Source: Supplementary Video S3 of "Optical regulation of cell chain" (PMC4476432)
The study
The authors use light from tapered optical fibre probes (FPs) to hold living E. coli (DH5α) in a chain in liquid suspension, and test whether a second probe can be used to act on single cells in that chain.

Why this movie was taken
It accompanies the experiment on the contact sequence (order of neighbouring cells) in a chain of 10 E. coli. It is a single-panel optical microscope view recorded with a CCD; there is no fluorescent marker or stain described for it. FP 1, the probe at lower right from whose tip the chain extends, carries a 980 nm laser at 30 mW. FP 2, the probe at left, sits at about 50° to FP 1, can be moved, and its 980 nm laser can be switched on (50 mW) or off. The cells are rods, modelled as about 1.5 µm long and 0.5 µm wide, suspended in diluted PBS on a glass slide. No clock or scale bar is visible in the supplied frames, and the frame interval is not stated.

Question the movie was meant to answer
What happens to the position, orientation and order of the cells in the chain when FP 2 is moved near it and its laser is switched on or off?

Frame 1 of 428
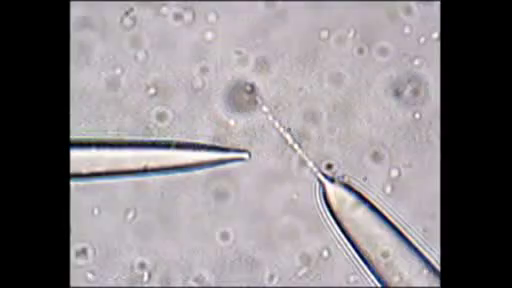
The system is a row of separate *E. coli* cells held together by light, not a filament grown by division. Each rod has a higher refractive index than the PBS, so the gradient force at FP 1's tip draws it into the beam and turns its long axis along the light. From other work on tapered fibres, a trapped *E. coli* cell also guides and refocuses light out of its far pole, which extends the gradient force and lets it capture the next cell (PMC7074902, PMC8190087). Each cell's place therefore depends on the light passed on by those before it, as well as on any contact between their walls.

In this frame the chain is assembled and straight: small bright units run in single file from FP 1's tip along its axis, consistent with rods lying pole to pole, though I cannot count ten with confidence. A dark disc falls across the outer end. It sits in the same place in the study's other films, so it is a shadow in the optics and not an object the cells could touch. Unstained cells around the chain lie scattered at different depths, the unordered state that Brownian motion would restore in the chain without light.

FP 2's tip is separated from the chain by several cell lengths, and the chain shows no bend or gap toward it. Its laser state cannot be seen. The test is whether a second, local optical force can overcome FP 1's hold on one cell and change its position, orientation or order.

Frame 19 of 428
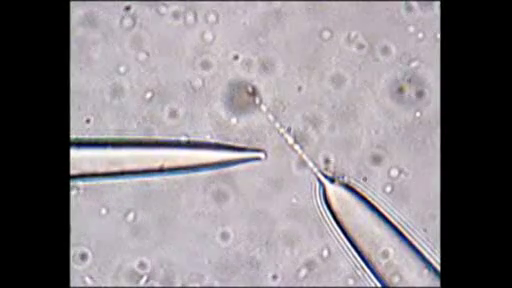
The chain keeps its form while FP 2 approaches, so FP 1's light is still setting where the cells sit and how they point. FP 2's tip advances by very roughly one to two cell lengths, faster toward the end of the interval, yet the row stays straight along FP 1's axis and no cell visibly leaves, turns or opens a gap. The fluid pushed by this slow advance is therefore too weak to displace the bound cells visibly.

Nearby free cells shift by differing amounts and change focus, as expected from Brownian motion, perhaps with some local flow. They make a useful comparison: the same suspension that lets loose cells wander does not disorder the chain.

No cell is pulled toward FP 2 or collects at its tip. That fits its laser being off, but the tip is still a few cell lengths from the row, where even a lit probe might exert little force. The small changes in brightness along the chain do not show any exchange of neighbours.

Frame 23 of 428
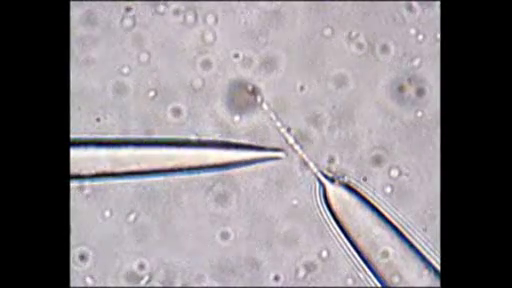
The chain still holds its form with FP 2 now much closer. FP 2's tip has roughly halved its distance from the middle of the row, to about one cell length, with the fastest step at the end. The cells facing it stay in line along FP 1's axis: none visibly bends away, rotates or opens a gap.

Several free cells, especially on FP 2's side, drift slightly in the direction of its advance, while others barely move. This suggests that moving fluid carries some of them, on top of Brownian motion. The bound cells do not follow, probably because FP 1's light, relayed from cell to cell, restores them faster than this weak drag displaces them.

FP 2's tip has captured no cell, even at this range. That makes an unlit probe more likely than before, though it does not prove it. The cells' brightness varies along the row, but no exchange of neighbours can be followed.

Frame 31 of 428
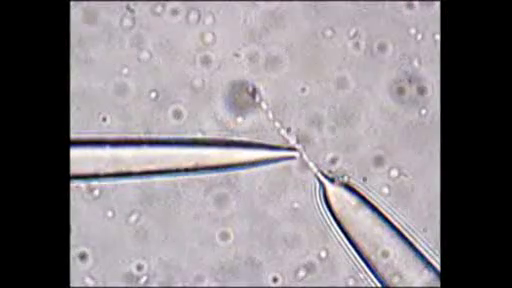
FP 2 reaches the chain, and the row takes the contact without breaking. Its tip crosses the last cell length or so and stops against or just over the inner half of the row, perhaps by the third or fourth cell from FP 1. Cells remain in file on both sides, with none carried off.

The cells beyond the tip keep their spacing and their line to within about a tenth of a cell length, and they look no more separate from one another than before contact. FP 1's light, relayed past or around the tip, together with contact between neighbouring walls, is therefore still enough to hold the outer row. First contact by itself, whether mechanical or optical, does not disorder it.

No cell has clearly rotated out or swapped neighbours, and FP 2's laser state remains unknown. The tip now covers a short stretch of the row, so a small turn of the cell directly beneath it could be hidden.

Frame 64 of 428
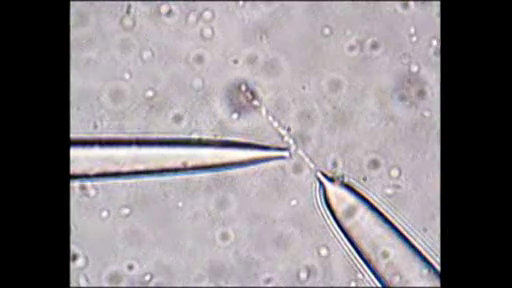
FP 2 pushes into the chain and then holds one cell beside its tip, so the row bends and opens there while staying assembled on both sides. The tip first presses in by almost a cell length, crossing the row so that the file wraps around it. It then backs off by about one and a half cell lengths, holds almost still and edges back again.

As the tip backs off, the outer cells lie up to about a third of a cell length toward its side. The whole row also slides outward along FP 1's axis: the innermost cells by about half a cell length, opening clear fluid at FP 1's tip, and the outer ones by nearly a whole length. FP 1's grip on the first cell has evidently been loosened, by the mechanical push, by blocked light, or by FP 2's own light.

At the end a rod at the tip stands well off FP 1's axis, with its far pole still against the outer file and a narrow gap between it and the inner segment. One cell is probably being held there. FP 2's laser could supply that hold, which weakens the earlier lean toward an unlit probe, but adhesion could look similar. No cell is carried away and no neighbours visibly swap.

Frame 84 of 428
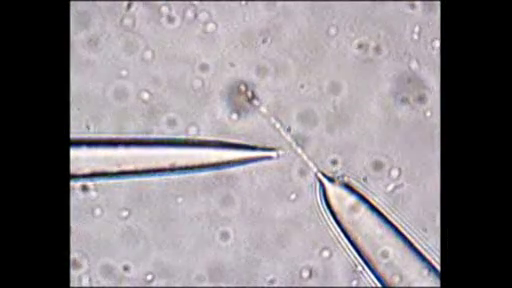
FP 2 takes a single cell out of the chain, and the row closes behind it. The hooked rod at the tip, still touching the outer file at first, leans away from FP 1's axis as the probe creeps back. The neighbour just outside it then swings its inner pole onto the end of the inner segment, so the file is continuous again before the removed cell is fully clear. FP 1's light, passed on by the inner cells, probably pulls that pole into place once the held cell no longer fills the gap.

Once free of the row, the removed cell turns within a few frames from nearly across FP 2's axis to roughly along it, and ends as a small compact unit at the tip. Such a quick turn onto the second probe's axis is what an optical torque from a lit FP 2 would do. Adhesion by one pole could keep the cell but would not obviously align it.

The inner cells return to FP 1's tip. The outer cells come back to its axis, moving inward by less than half a cell length, so the row does not shorten by one cell even though one has left. Spacing along the row is evidently adjustable, and length alone cannot count the cells. The removal brings two former non-neighbours together.

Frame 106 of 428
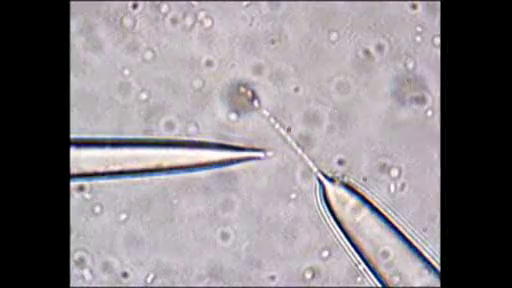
The chain stays closed and straight along FP 1's axis, while the removed cell travels with FP 2. The probe holds almost still for most of the interval, then withdraws by roughly another cell length at the end. During the pause the cell is only a compact spot, about half a cell length long and slightly off the probe's axis, so it probably tilts through the focal plane and is not yet fully aligned. As FP 2 withdraws, the cell moves onto the axis and begins to lengthen along it, so its hold withstands the drag of that step and its alignment improves. FP 2's laser probably traps it by the same gradient force that FP 1 uses, though adhesion to the tip is not excluded.

Loose rods beside FP 1 change orientation over this time, whereas the chain does not, as expected if its cells are constrained against Brownian rotation.

The row has no lasting gap and does not shorten. Its neighbours had already closed up after the removal, but their new order cannot be read without identifying individual cells.

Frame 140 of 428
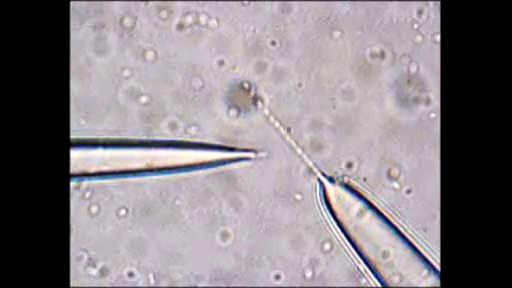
FP 2 keeps its captured cell through both a withdrawal and a change of direction, and the cell completes its alignment. The tip retreats by about one and a half cell lengths at the start, pauses, then edges back toward the row by most of a cell length. Early in the retreat the compact unit grows to a thin rod about one cell long lying on FP 2's axis, and it keeps that length and direction afterward. This fits a single *E. coli* rotating fully into the focal plane, although a second short cell joining end to end would look alike and none is seen arriving. A lit FP 2 would both grip and align the cell like this, but adhesion by one pole could too; only switching the laser off would separate them.

The chain stays straight and closed on FP 1's axis and does not react to these moves, so any force from FP 2 is too weak or too local at this distance to disturb it. Bright units at its outer end, under the optical shadow, shift slightly, possibly because relayed light holds cells more loosely there. The cell order still cannot be read.

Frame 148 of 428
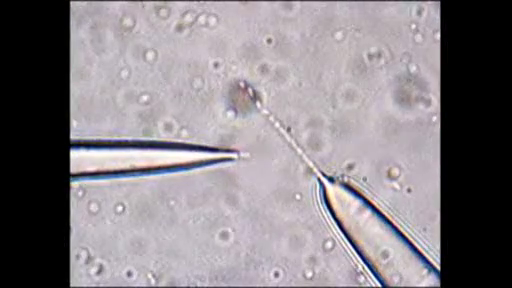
FP 2 carries its captured unit farther from the chain, and the hold keeps pace with the retreat. The tip withdraws fairly steadily, by nearly two lengths of the unit, which stays end-on along FP 2's axis. Some loose cells near the probe shift only slightly the same way and others barely move, so shared flow alone cannot explain its travel. Optical trapping remains the likely grip, with adhesion still possible.

The inner chain stays closed on FP 1's axis. The clearer change is at the outer end: within the optical shadow, bright units now look like separate short rods nearly continuing the row's line, where before they were a looser cluster. Relayed light from FP 1 is probably orienting distal cells, perhaps newly recruited ones, though a focus shift could also make cells already there visible. If they belong to the chain, its visible length cannot tell us whether the removal shortened it.

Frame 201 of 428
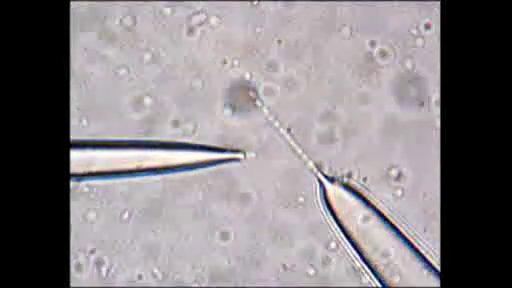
FP 2 keeps its captured cell through another reversal and a long pause. After a brief further retreat, the tip moves back toward the row by about one and a half lengths of the held unit, ending a little nearer than it began, then stays still. The unit remains a thin rod along FP 2's axis, even as loose cells nearby shift and change focus. Brownian motion would probably have turned or carried off an untethered cell, so a continuing optical hold is likely, though adhesion still fits because no release has been tested.

The inner chain stays straight and closed on FP 1's axis, with no visible response to FP 2 at this range. Its outer end is less stable: the outermost bright unit, first seen within the optical shadow, moves outward past the shadow's edge and sideways off the row's line. Light relayed through many cells has probably become too weak to hold it there, if it was bound at all. This weakens my earlier suggestion that the outermost unit had been recruited. The cell order remains unreadable.

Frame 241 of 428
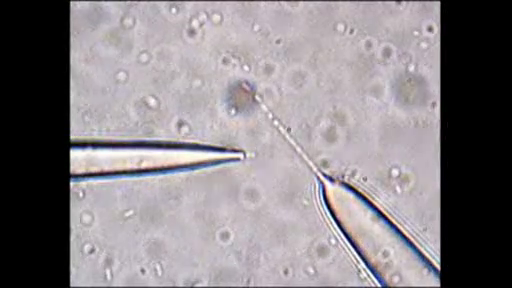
Both groups of cells stay where light appears to hold them, and no rearrangement occurs. FP 2 hardly moves, and its captured unit remains a short rod on the probe's axis throughout, while loose cells nearby drift, turn or change focus. Because the probe is still, probe-driven flow cannot be what keeps the unit in line. The pause therefore supports a sustained hold that suppresses Brownian rotation, most likely FP 2's light, but it cannot exclude adhesion by one pole.

The chain stays straight and closed along FP 1's axis over its inner and middle parts, with no response to the cell held a few lengths away. At the outer end, a rod within the optical shadow sits a little apart from the last clear unit of the row. Relayed light probably grips weakly there, but contrast in this patch changes too much to call it a detachment. With FP 2 still, the row keeps its form without further adjustment, but individual cells cannot be identified, so their order remains unreadable.

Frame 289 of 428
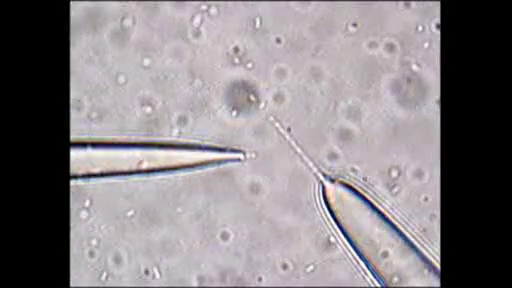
The chain's outer end is loosening while its inner part stays tightly bound. At the start, the row runs almost unbroken to the edge of the optical shadow. A rod near the end first tilts across the line and then separates. By the end, the continuous file stops roughly one to two cell lengths short, and two short bright units lie beyond it, with the nearer one turned well off FP 1's axis. The gap is complete by about frame 280 and stays open, so it is a real separation and not the earlier flicker at this end.

FP 2 hardly moves and keeps its captured unit, so a fresh push from the probe is an unlikely cause. The unit now shows two bright spots along the probe's axis without growing longer, which could be the two ends of one cell or two short cells in line. In other *E. coli* chains light is lost at about a quarter of a decibel per micrometre (PMC8190087), and in chains of another bacterium the cells at the loose ends move most (PMC12310765). Weak relayed light at the far end is thus a good explanation here, although a loose cell crossing the beam or local flow could also contribute.

The remaining file stays straight and closed. Its shortening cannot be counted as removal by FP 2, and the cell order is still unreadable.

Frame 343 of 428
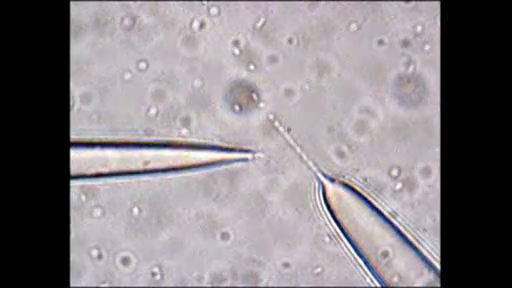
The outer end of the chain stays loosely bound and does not disperse, while FP 2 begins to carry its captured cell back toward the row. The nearer of the two separate units keeps its place by the line but turns freely: it lies oblique to FP 1's axis, then nearly across it, and then becomes a round spot, as a rod seen end-on would. Relayed light there still limits its position but no longer sets its orientation. The last unit of the continuous file also becomes rounder, with a narrow gap behind it, and may be rocking in the same weakened light.

Neither separate unit diffuses away while free cells wander, so weak optical binding fits better than complete escape. Adhesion to the slide is another possibility.

FP 2 stays still for most of the interval, then advances by about one cell length at the end. Its unit moves with it, still on the probe's axis, so the hold survives forward motion too; trapping and adhesion remain indistinguishable. The tip is still several cell lengths from the row, which stays straight. A return to the chain is possible, but no cell has been inserted or released.

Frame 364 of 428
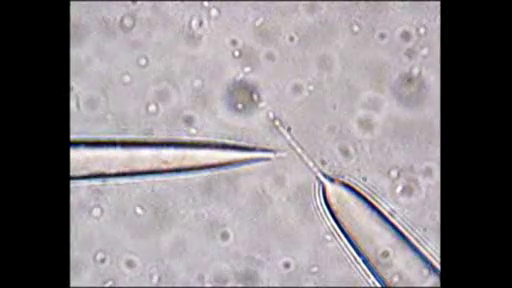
FP 2 brings its captured cell back to within roughly one to two cell lengths of the chain's inner half, and the hold survives the whole approach. The tip creeps forward, nearly stops, then speeds up, and the short unit stays at its end on FP 2's axis, pointing at the row. A loose cell just beside the probe drifts the same way but covers less than half the distance, while cells farther off hardly follow. Dragged fluid therefore moves nearby cells only partly, so the unit must be bound to the tip, whether by FP 2's light or by adhesion.

The facing cells stay in file on FP 1's axis and open no gap, so neither the flow nor any light from FP 2 yet overcomes their hold. The outer end remains beaded, with its two separate units near the line. If a return is intended, the held cell must still turn onto FP 1's axis and its new neighbours part; neither has begun.

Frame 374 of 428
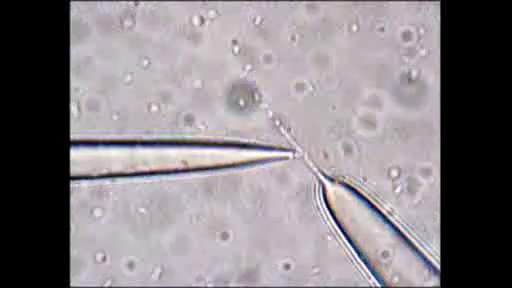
The captured cell has been brought up to the chain and meets it side-on in the inner half, and at the end of the interval the row gives way there. FP 2 advances quickly, slows, then takes a last step of part of a cell length. The held unit stays at its tip throughout, so the grip lasts right up to contact.

Until just before the last frame the facing cells stay in an unbroken line on FP 1's axis. Then the file breaks at the point of contact: the inner segment ends in a cell that leans off the axis, and the outer segment starts slightly toward FP 2's side, as if the held cell has been wedged between two neighbours. The push of the probe could part them, but FP 2's light acting on the nearest cells would help. The cells farther out keep the spacing and separation they already had.

An opening beside the held cell is the first step an insertion would need, but the cell has not visibly turned onto FP 1's axis, and probably cannot while FP 2 grips it. If FP 2's laser were switched off, a trapped cell should come free and FP 1's light could draw it in, whereas an adhering one should stay put.

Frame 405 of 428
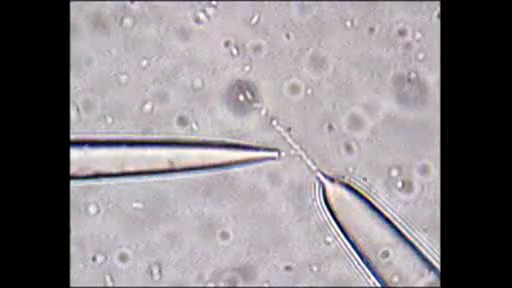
FP 2 works its captured cell into the opened row, then backs away and leaves a body behind. At first the tip presses in a little farther, and the break at the contact stays open for about twenty frames. The last cell of the inner segment swings well off FP 1's axis and stands at an angle beside the tip, so the local forces now overcome FP 1's hold on this one cell while its inward neighbours stay in line.

FP 2 then withdraws, slowly at first and faster later, ending one to two cell lengths clear. The swung cell comes back toward FP 1's axis and the file rejoins. A small bright unit stays against the side of the row, more than half a cell length off its axis, and another compact unit stays close to the tip with fluid between them. FP 2 arrived with a unit about one cell long, so either this was two short cells end to end, or one of the two bodies came from the row. Loss of grip on the flank unit fits FP 2's laser having been switched off.

During the withdrawal the outer file starts to slide outward, by about a fifth of a cell length, and the loose units beyond it move farther. Restored light could push them, or an added cell could make them give way. The flank unit has not entered the line, so insertion is not yet shown.

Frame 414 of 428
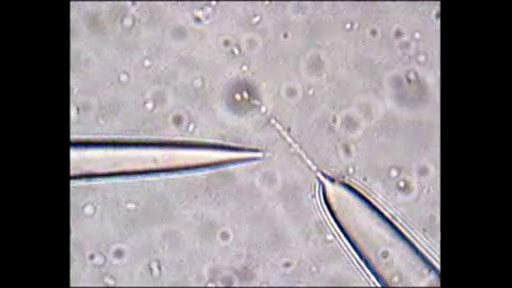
The body brought to the row has been left there, because FP 2 pulls back while a small unit stays on the flank of the chain. FP 2 hardly moves at first, then retreats in uneven steps by nearly two cell lengths. Another small unit near its tip goes with it, and clear fluid opens between the two, so they are not one cell bridging the probe and the row. The flank unit keeps a steady place beside the inner half of the row for most of the interval, more than half a cell length off its axis, then fades and starts to close on the row in the last frames.

If FP 2's laser is off, FP 1's light should draw a released cell onto its own axis, which is the direction of this last move. The unit that follows FP 2 complicates this, because it could be a cell still held or stuck there.

The row stays straight. Its part outward of the flank unit continues to slide outward by about a quarter of a cell length while the inner cells do not move, as recovered relayed light or an entering cell might produce. I cannot yet see a new cell between two neighbours, so insertion remains unproven.

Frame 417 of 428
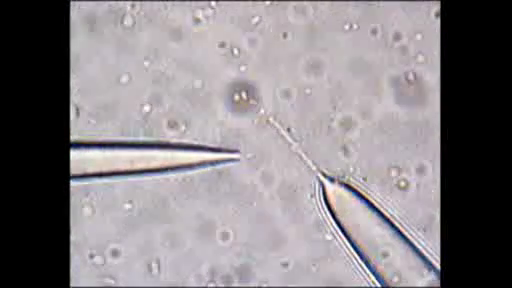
The cell left on the flank is drawn into the chain. FP 1's light or contact with the neighbouring walls now holds it, and FP 2 does not. Within a few frames the separate flank unit moves from about half a cell length off FP 1's axis almost onto it and merges with the row, leaving a thickened spot in the inner half. At the same time the file outward of this spot slides outward by roughly another seventh of a cell length, while the cells inward of it stay put, as expected if a cell takes up room between them. In another film of this study (Supplementary Video S2), a cell that a probe leaves at the end of a chain likewise swings into the chain's line as the probe backs off.

The spot is wider than the file, so the cell may lie partly beside its neighbours or tilt through the focal plane. A full turn onto FP 1's axis is not seen.

FP 2 is still at first, then retreats with increasing speed by roughly two to three cell lengths. The faint unit ahead of it retreats almost as far as the tip, with perhaps a slightly wider gap. Loose cells beside the probe drift the same way but cover well under half that distance, so shared flow alone is a poor explanation. A weakly held or stuck cell remains possible, which keeps the laser state uncertain.

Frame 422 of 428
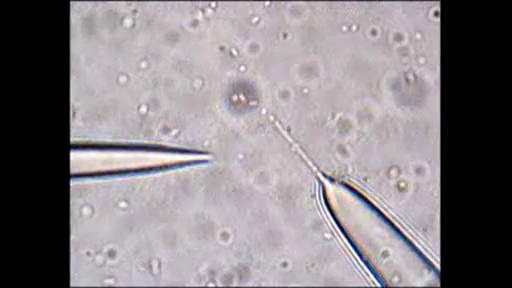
FP 2 loses the faint unit ahead of its tip, which shows that this is a separate body, probably a cell, and not light from the tip or something stuck to it. The unit follows at first, then lags as the retreat speeds up: the tip moves back about three cell lengths, the unit about one. The gap between them grows from roughly one cell length to about three, and the unit turns from a streak on FP 2's axis into a compact bright spot, so it has lost its alignment as well as its hold. It now drifts about as far as loose cells near the probe, so fluid drag probably accounts for its motion, contrary to my last note. This fits FP 2's laser being off, although a weak trap could also fail.

The chain stays straight. The thickened spot on its inner half remains close to FP 1's axis, and the outer file settles with only a slight further outward shift, so the row has adjusted to the merged cell. Whether the merged cell or the stray one is the cell first taken from the row is unclear, so the new order cannot be read.

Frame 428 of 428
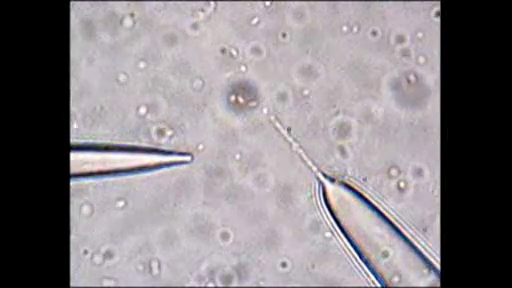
The chain stays assembled while FP 2 leaves without a cell, so FP 1's light alone is enough to keep the row in order after the manipulation. FP 2 retreats by about two more cell lengths in uneven steps, and its tip ends bare. The stray unit moves less than half a cell length, so the gap between them widens to about five. Another loose cell passes beside the tip without being drawn onto it or aligned with its axis. Weak drag probably explains both small movements, and a laser that is off remains the likeliest reason for the lost grip.

The row stays straight on FP 1's axis. The merged cell remains as a slight thickening in the inner half, in places no longer separable from the file. The outer file now lies about three-quarters of a cell length farther out than before FP 2's return, with the inner cells almost where they were. This is close to the room one added cell would need, although relayed light pushing the cells apart could also contribute.

Overall, the movie shows one cell removed, carried and turned by FP 2, and supports one cell being returned to the row at about the same distance from FP 1. The cells cannot be told apart, so a changed contact sequence is not proven.

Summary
FP 1's light holds separate *E. coli* in a file; in other work each cell relays light that traps and aligns the next (PMC7074902, PMC8190087). Times are frame numbers, since no clock is shown. FP 2 approached and touched a straight chain without visibly disturbing it (1–31). It then pushed through the row, which bent, slid outward along its axis and opened beside the tip (33–70). One cell from the inner half came away with FP 2, its outer neighbour swung in to close the gap (70–77), and the freed cell turned toward FP 2's axis (77–84), becoming a rod about one cell long on that axis by about 112. FP 2 held this unit through retreats, reversals and pauses while loose cells wandered (112–364). Meanwhile the chain's outer end separated and one cell there turned freely without dispersing (258–343). FP 2 brought its unit back and the row broke open at the contact (374–397). On withdrawal one body stayed on the row's flank and another followed the tip (398–413). The flank body was drawn into the row (414–418); the other lagged, lost alignment and was left behind (417–422). FP 2 ended bare and the row straight (428).

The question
The movie answers this largely for position and orientation, only partly for order. Position: FP 2 takes one cell out of the row (64–77), carries it, and loses its grip after the return (398–422). Orientation: the freed cell leaves FP 1's direction and comes to lie along FP 2's axis, while the remaining row keeps FP 1's axis. Order: removal makes former non-neighbours touch. On return, a flank cell merges with the row and the file beyond it ends about three-quarters of a cell length farther out, with the inner cells almost unmoved (398–422). This supports insertion, but the outward slide begins before the merger and the inserted cell is not seen turning fully into line. It enters at about the same distance from FP 1 as the removal, and cells cannot be identified, so a different final sequence is not shown. The laser state is never shown; quick alignment, sustained hold and later loss fit on, then off.

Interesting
1. While FP 2 sits in the row, the cells slide outward, by about half a cell length near FP 1 and nearly a whole one farther out; after removal only the inner cells return fully (41–84). Spacing may thus be set by a balance of relayed gradient force and light pressure, and row length would not count cells. Moderately sure of the movement, unsure of the cause. Test: touch the row with a lit, an unlit and an index-matched probe while tracking labelled cells.

2. At the chain's outer end a cell loses alignment and turns freely but stays near the line (258–343). Light loss along the chain may let orientation fail before position does. Moderate confidence; adhesion to the slide is an alternative. The dark disc there is a shadow in the optics, not an obstacle. Test: measure angular and positional fluctuations of end cells against chain length and FP 1 power.

3. FP 2 returns with a unit one cell long, yet two bodies part there (398–422). Either it held two short cells, or it drew one out of the row while losing another, an exchange instead of a simple insertion. Low confidence. Test: label the transferred cell fluorescently and record the laser state with the images.

